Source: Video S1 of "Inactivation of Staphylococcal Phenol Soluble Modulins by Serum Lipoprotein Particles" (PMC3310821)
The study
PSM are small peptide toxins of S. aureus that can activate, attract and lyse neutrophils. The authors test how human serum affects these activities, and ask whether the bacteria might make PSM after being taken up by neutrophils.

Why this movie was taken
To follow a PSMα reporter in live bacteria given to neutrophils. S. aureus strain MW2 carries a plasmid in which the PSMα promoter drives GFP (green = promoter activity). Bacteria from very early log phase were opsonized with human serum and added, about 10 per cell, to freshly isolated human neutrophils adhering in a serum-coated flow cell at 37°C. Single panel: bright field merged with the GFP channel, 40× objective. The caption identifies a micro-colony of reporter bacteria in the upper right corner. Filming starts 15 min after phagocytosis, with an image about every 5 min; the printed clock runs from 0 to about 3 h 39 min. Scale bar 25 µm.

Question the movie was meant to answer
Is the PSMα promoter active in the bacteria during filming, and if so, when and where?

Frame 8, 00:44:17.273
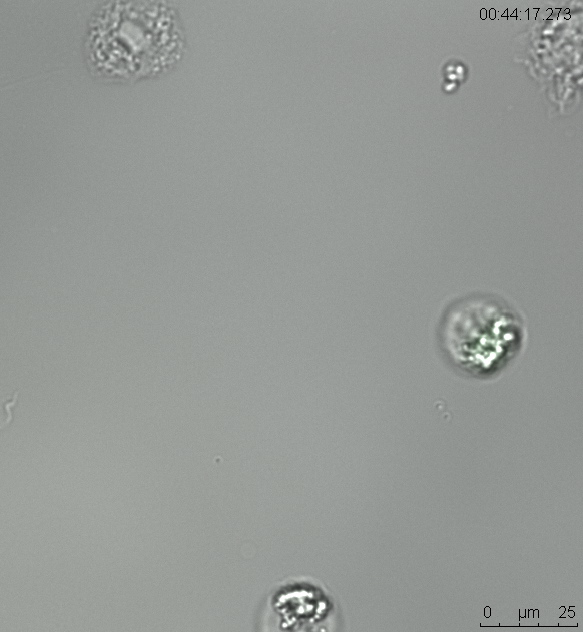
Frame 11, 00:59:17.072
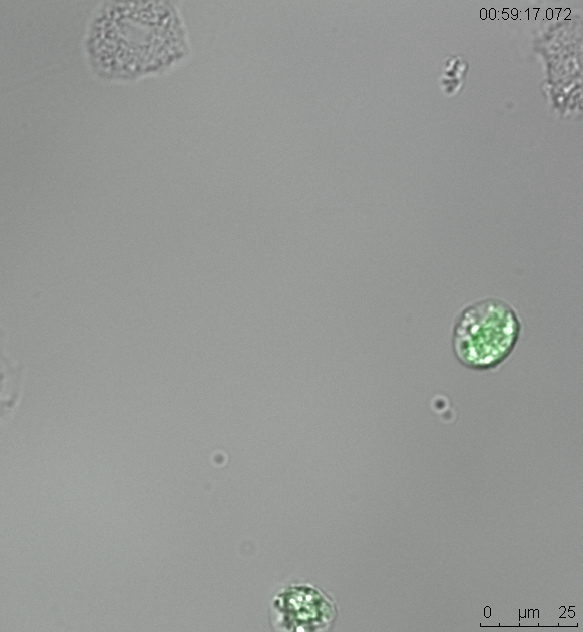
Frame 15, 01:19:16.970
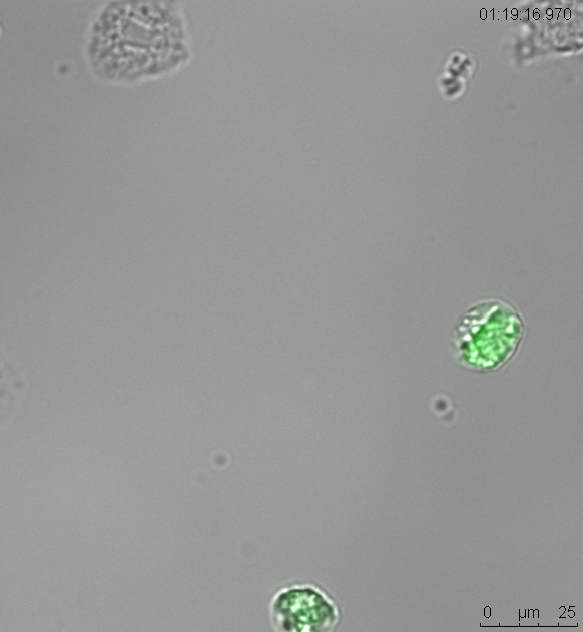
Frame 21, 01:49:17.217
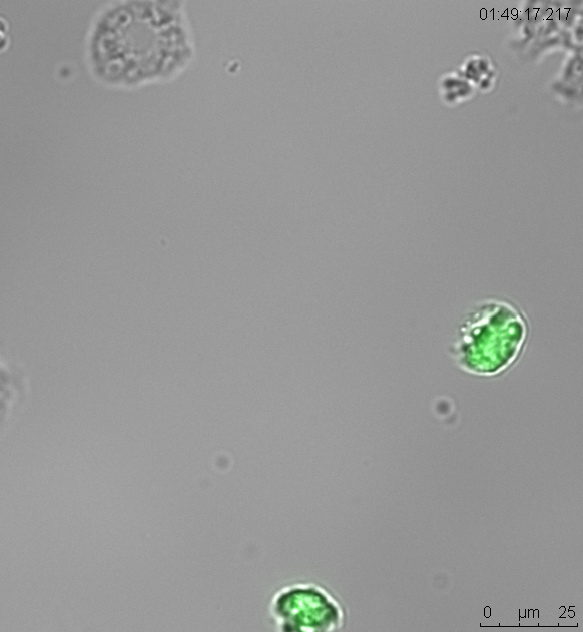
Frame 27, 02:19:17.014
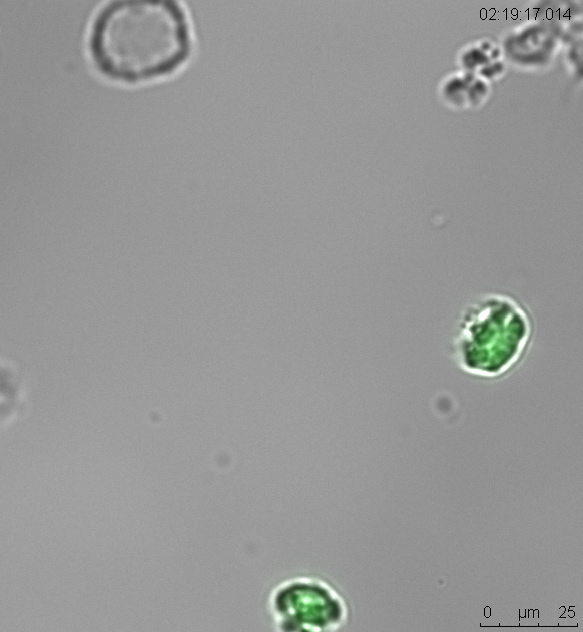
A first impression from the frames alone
Staged opening of a clear centre turns a GFP-negative neutrophil into a smooth, inert ring. Seen: the pale centre is angular and striped until about 01:29, lens-shaped at 01:39, rounded at 01:44 and wider at 01:49. At 01:54 it nearly fills the cell, with granules in a thin rim, and by 01:59 the cell is a smooth ring that stops rearranging. The stationary particles below the right-hand neutrophil are in similar focus at 00:49-00:54 and 01:54, yet the ring exists only at the later time, so focus alone does not explain it. Known: nuclear rounding and chromatin swelling precede extracellular trap release. Inference: a NETosis-like death without visible promoter activity in this cell. A giant vacuole or lytic swelling is the alternative.

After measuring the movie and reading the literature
One neutrophil's centre clears, then granules stop moving
In one flattened white blood cell with no visible bacterial toxin-gene signal, the pale centre rounds up and within about fifteen minutes the granules are confined to the edge, after which they nearly stop moving until the cell rounds up an hour later, which resembles the nuclear swelling already known from some neutrophil deaths but was not tested with any dye.

Nothing in this movie can show that the cell made traps, or even that it died: there is no DNA dye, no death dye and no uninfected control. What follows is one cell in one movie.

A flattened neutrophil at the top edge carries no visible promoter signal. For an hour and a half it keeps a small angular pale body in the middle, with granules shifting around it. Between about 01:34 and 01:54 this body becomes lens-shaped, round and wide, until the granules form only a thin rim. The clear circle grows from 4.4 to 13.1 um in four frames, around nearly the same point.

Focus moves twice at this moment, so frames of equal focus were compared, using a particle fixed on the glass. Inner texture relative to outer is 1.25-1.32 in frames 9-10 and 0.12 in frame 22; it is 0.97-1.25 in frames 16-19 and 0.17-0.20 in frames 37-43. The clearing is real. The smooth look of the ring is not: it is mostly defocus, because the in-focus ring is granular.

Granule movement then almost stops. At equal focus the similarity of successive images rises from 0.44-0.59 to 0.88-1.00, while the other spread cell keeps changing. But the cell is not permanently inert. Around 03:00 it rounds up, narrows, and granules move inward; at the end the clear circle, 5.9 um, is no wider than just before the ring formed. The outline was not enlarged when the ring appeared.

Swelling of the nucleus is the most likely reading, about 60%. NETosis filmed with DNA dyes has the same order and speed, but PVL also swells neutrophil nuclei, and lysis or a large vacuole would fit the empty centre. The trigger is untested.

The contrast with GFP-bright neighbours does not help. Both of these (2 of 2) change shape and show a pale swollen zone before GFP is bright, so they are not healthy controls. Of two spread cells without GFP, one made the ring; the other is cut by the border. Weak GFP could be lost in the file, and whether the ring cell holds bacteria is unknown.

Figure 7 shows the ring at 120 and 180 minutes without comment; the Results on phagocytosis and the Discussion do not mention it. The nearest opened paper is PMC6138659; what remains new is a single unlabelled example in an infected chamber. The value is small.

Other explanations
(1) Leukotoxin swelling (about 27%, part of the 60%). FOR: purified PVL rounds and swells neutrophils and nuclei for hours (PMC2798753); MW2 has PVL (established knowledge); serum does not block PVL lysis (source Figure S2B). AGAINST: 1 of 2 spread cells; live PVL+ and PVL- strains did not differ after uptake.
(2) Membrane lysis with granule redistribution, nucleus not swollen (about 18%). FOR: rapid slowing, optically empty centre, outline not enlarged. AGAINST: clearing spreads over 3-4 frames; PSM-treated cells were destroyed without characteristic morphology.
(3) Giant or fused vacuole (about 15%). FOR: two round ringed bodies in frame 21; centre texture 1.9 equals background 1.9-2.5 in 22; later shrinkage. AGAINST: starts at the central body; no separate vacuole border seen.
(4) Focus artefact for the whole event (under 5%): rejected by two focus-matched comparisons; focus does explain the smooth look in 23-35.
Trigger, separate from mechanism: light, glass contact or spontaneous death cannot be excluded; no uninfected control.

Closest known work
Nearest, opened at search terms: PMC6138659, live PMA/LPS/ionophore NETosis; chromatin expands within minutes to the membrane, the cell rounds, the membrane ruptures. Same order and speed; here no DNA dye, S. aureus present, no rupture seen. Left as new: only a bright-field example in a S. aureus chamber, with about an hour between clearing and rounding, n = 1.
PMC10418979 (opened): flattening then nuclear swelling, PMA/A23187, fixed cells.
PMC2798753 (opened): PVL causes rounding and swelling of cells and nuclei; purified toxin.
PMC5343011 (opened): PSM-alpha2 disrupts the nuclear envelope in 5-10 min; synthetic peptide.
PMC8884242 (opened, review): S. aureus NET pathways.
PMC5423591 (opened): live imaging of NETosis inducers including S. aureus.
PMC7132277: could not be opened, so not used as a test.

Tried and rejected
Withdrawn from my first draft: 'the GFP-bright cells kept their shape'. In 2 of 2 GFP cells the shape changes strongly between frames 5 and 6 (a 14-min gap), with a pale swollen zone in 6-8 before GFP is bright, then compaction by 10 (also Figure 7 t=45). They may be dying too, so they are not a healthy comparison.
Automatic cell area merged with the halo, not used. First particle search window missed the particle; corrected in a check. Gaussian blur control gave false clear areas, so only focus-matched pairs are used. Frozen or repeated frames rejected: every frame differs (2.5-5.3). Second ring in the upper-right cell: curved dark edge in 33-36, no clear centre, cell cut by the border.

